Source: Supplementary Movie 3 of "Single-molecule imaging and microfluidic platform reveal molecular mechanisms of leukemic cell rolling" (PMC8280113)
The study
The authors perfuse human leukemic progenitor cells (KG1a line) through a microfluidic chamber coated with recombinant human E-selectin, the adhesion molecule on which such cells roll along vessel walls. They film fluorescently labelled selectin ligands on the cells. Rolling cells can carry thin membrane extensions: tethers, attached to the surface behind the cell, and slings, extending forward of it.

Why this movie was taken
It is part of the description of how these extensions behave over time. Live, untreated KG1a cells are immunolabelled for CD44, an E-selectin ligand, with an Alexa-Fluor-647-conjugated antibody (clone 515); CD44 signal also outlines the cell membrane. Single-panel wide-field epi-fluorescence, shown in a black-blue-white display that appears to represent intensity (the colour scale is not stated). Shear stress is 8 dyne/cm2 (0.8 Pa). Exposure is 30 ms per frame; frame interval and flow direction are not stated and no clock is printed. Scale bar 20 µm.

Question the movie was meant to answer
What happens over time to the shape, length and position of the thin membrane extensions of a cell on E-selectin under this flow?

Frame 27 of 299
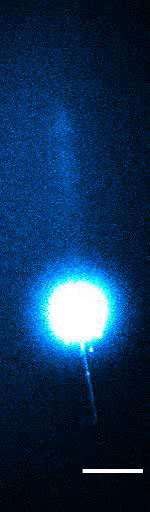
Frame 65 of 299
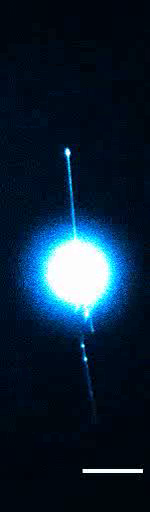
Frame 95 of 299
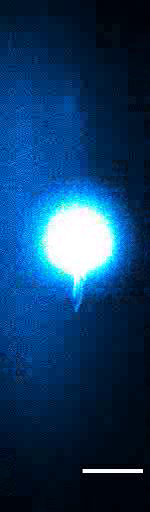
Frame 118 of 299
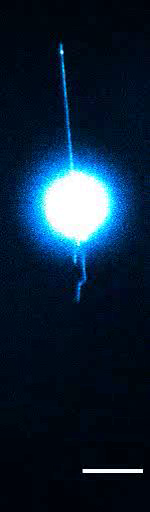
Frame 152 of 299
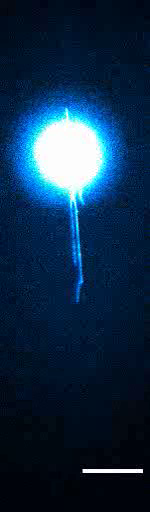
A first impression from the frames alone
CD44-rich slings come into focus at floor level but slide back over E-selectin without catching, while rear tethers hold for tens of frames. Seen: after about frames 43 and 111 each sling is as sharp as the rear tethers. Its tip still travels cellward against the flow, with no fixed point, corner or long pause in the sampled frames. Rear strands from the same cell keep tips and corners fixed for 50 frames or more. CD44 signal is present on both, and sling 1 even ends in a bright bulb. Established: selectin-ligand bonds can be catch bonds, short-lived at low force and longer-lived under moderate load. Inference: a slack, trailing sling may load its bonds too little to keep them, whereas a rear tether loads its own. Adhesion would then depend on load and not only on ligand and nearness. Alternatives: the sling hovers within the depth of focus without touching, or CD44 there lacks the right glycoform, clustering or partner ligand.

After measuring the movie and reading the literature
Forward membrane threads reel in without sticking
On one leukaemic cell, two of two long forward membrane threads shortened smoothly back toward the cell without a visible stop on the sticky floor, but the movie cannot show that they touched it, and three of six threads tracked in the paper's other movies stayed nearly still.

What could not be tested comes first: contact with the floor, force on the slings, and a floor without E-selectin. Without these the reason the slings fail to hold stays open.

When a rolling leukaemic cell loses a rear tether, the thread can swing forward and stream ahead of it as a sling. On the one cell in this movie, two of two long slings drop into focus and shorten back toward the cell. The first reader saw that they never catch on E-selectin, although they seem to lie at floor level.

The observation holds. Sling widths fall from about 14 to 2.4 px and from 13 to 2.5 px, matching rear tethers at 2.7-3.9 px, with both ends equally sharp. Tips then travel toward the cell, against the flow shown in Supplementary Figure 16, at 3.4 and 2.7 px per frame, about 38 and 30 um/s at 30 ms per frame. In the clean windows there is no one-frame stop. A rear strand end stays within about 2 px for 95 frames, so the method sees a held end. Sling 1 also shifts sideways as a whole, as an unpinned thread would.

Several measurements qualify this. Sling 2 is laterally as quiet as the rear strand. Sling 1 slows near frames 55-62, a bead on sling 2 slows at frames 112-120, and the sling 2 tip is unreadable from about frame 133, when a third strand appears. Brief bonds acting as friction are therefore not excluded.

The load interpretation does not follow. Sharpness locates a sling only to roughly a micrometre, whereas a selectin bond spans tens of nanometres. The slings are straight and being reeled in, so a resisting bond would be loaded at once; this is inference. The count is also against a general failure to hold: three of eight slings tracked across three movies stay nearly fixed, two in Movie 1 and one in Movie 6, while three of four in Movie 6 retract. The fixed ones may have landed or may be held at their root.

My best account, inferred, is a streaming thread reeling in with too little contact to stop it. The source paper reports the retraction and shows these same slings. Side-view neutrophil work shows slings hanging in the stream before landing, and a review describes reattachment. What is left as new is small: the speed and smoothness of two retractions at tether-like sharpness.

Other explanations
1. Transient sliding friction from short bonds, about 15%. FOR: dips of sling 1 near f55-62 and of sling 2's distal bead at f112-120; sling 2 laterally quiet; unreadable slow stretch at f133-135. AGAINST: no stop in the clean windows; beads can move within a fluid membrane or be tips of overlapping strands.
2. Wrong glycoform, clustering or partner ligand, about 8%. Not testable with CD44 label alone; sling 1's bright tip bulb argues only against loss of CD44.
3. Low-load catch-bond failure (first reader's), about 7%. FOR: a rear strand holds for 95 frames. AGAINST: slings not visibly slack; in Movie 1, two forward slings with no obvious rear-tether load have tips ranging over only 4-7 px in 100-140 frames while the cell centre advances 55-58 px. These may be landed, or held at a root in the rolling contact; not decided. No force measured.
4. Tips too fast to bind, about 5%. Slower Movie 6 slings (0.2-0.7 px/frame) also reel in, which argues against it.
5. Focus or codec artefact: rejected for the main motion, which far exceeds error while a rear strand stays fixed in the same frames. Bands at y about 80 in the sling 2 kymograph are probably codec blocks and were not used.

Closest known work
Nearest: PMC8280113 (source, opened) reports these very slings as retracting. Nearest other: PMC4928115 (opened, passages): neutrophils on P-selectin, side view; tethers break, swing forward, hang in the flow for several hundred ms, then land. Same: tether-to-sling conversion and alignment with flow. Different: cell and selectin; there slings land, here they reel in.
PMC8230032 (opened, passages): review; detached tethers retract little at high pulling force, so form slings, which swing forward, reattach and become load-bearing. Different outcome from these two slings.
Left as new: only the measured smoothness and speed of two retractions and their tether-like sharpness; no mechanism.
Not readable: PMC3433404 and PMC3514515, not in the open collection; Liu and Shao 2012 on tether retraction is seen only as a citation in PMC4928115. PMC7013535 (catch-bond model) seen only as a search hit.

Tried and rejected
Looked for one-frame stops: none in the clean windows; f133-135 of sling 2 is slow but contaminated by a third strand and the halo, so not used either way. Looked for repeated frames: none. Tested whether sharpness was only at the tip: no. Lateral spread as a test of freedom: separates sling 1 from the rear strand, but not sling 2. In Movie 6, two of the retracting tracks contain small backward steps (up to about 2 px) near tracking error, and the nearly fixed sling's tip estimate wanders from 184 to 198 when it blurs. The rear-end tracker loses the strand from about f205; only f105-200 used. Beads in sling 2 as evidence of sticking: not accepted. Movie 1's stationary slings as proof of landing: not accepted, since a root at the contact area could also keep a sling still. Movie 1 was sampled every 8th and Movie 6 every 3rd frame; Movie 1's 6 dyne part has severe codec damage and was not measured. Movies 4 and 7 not opened.

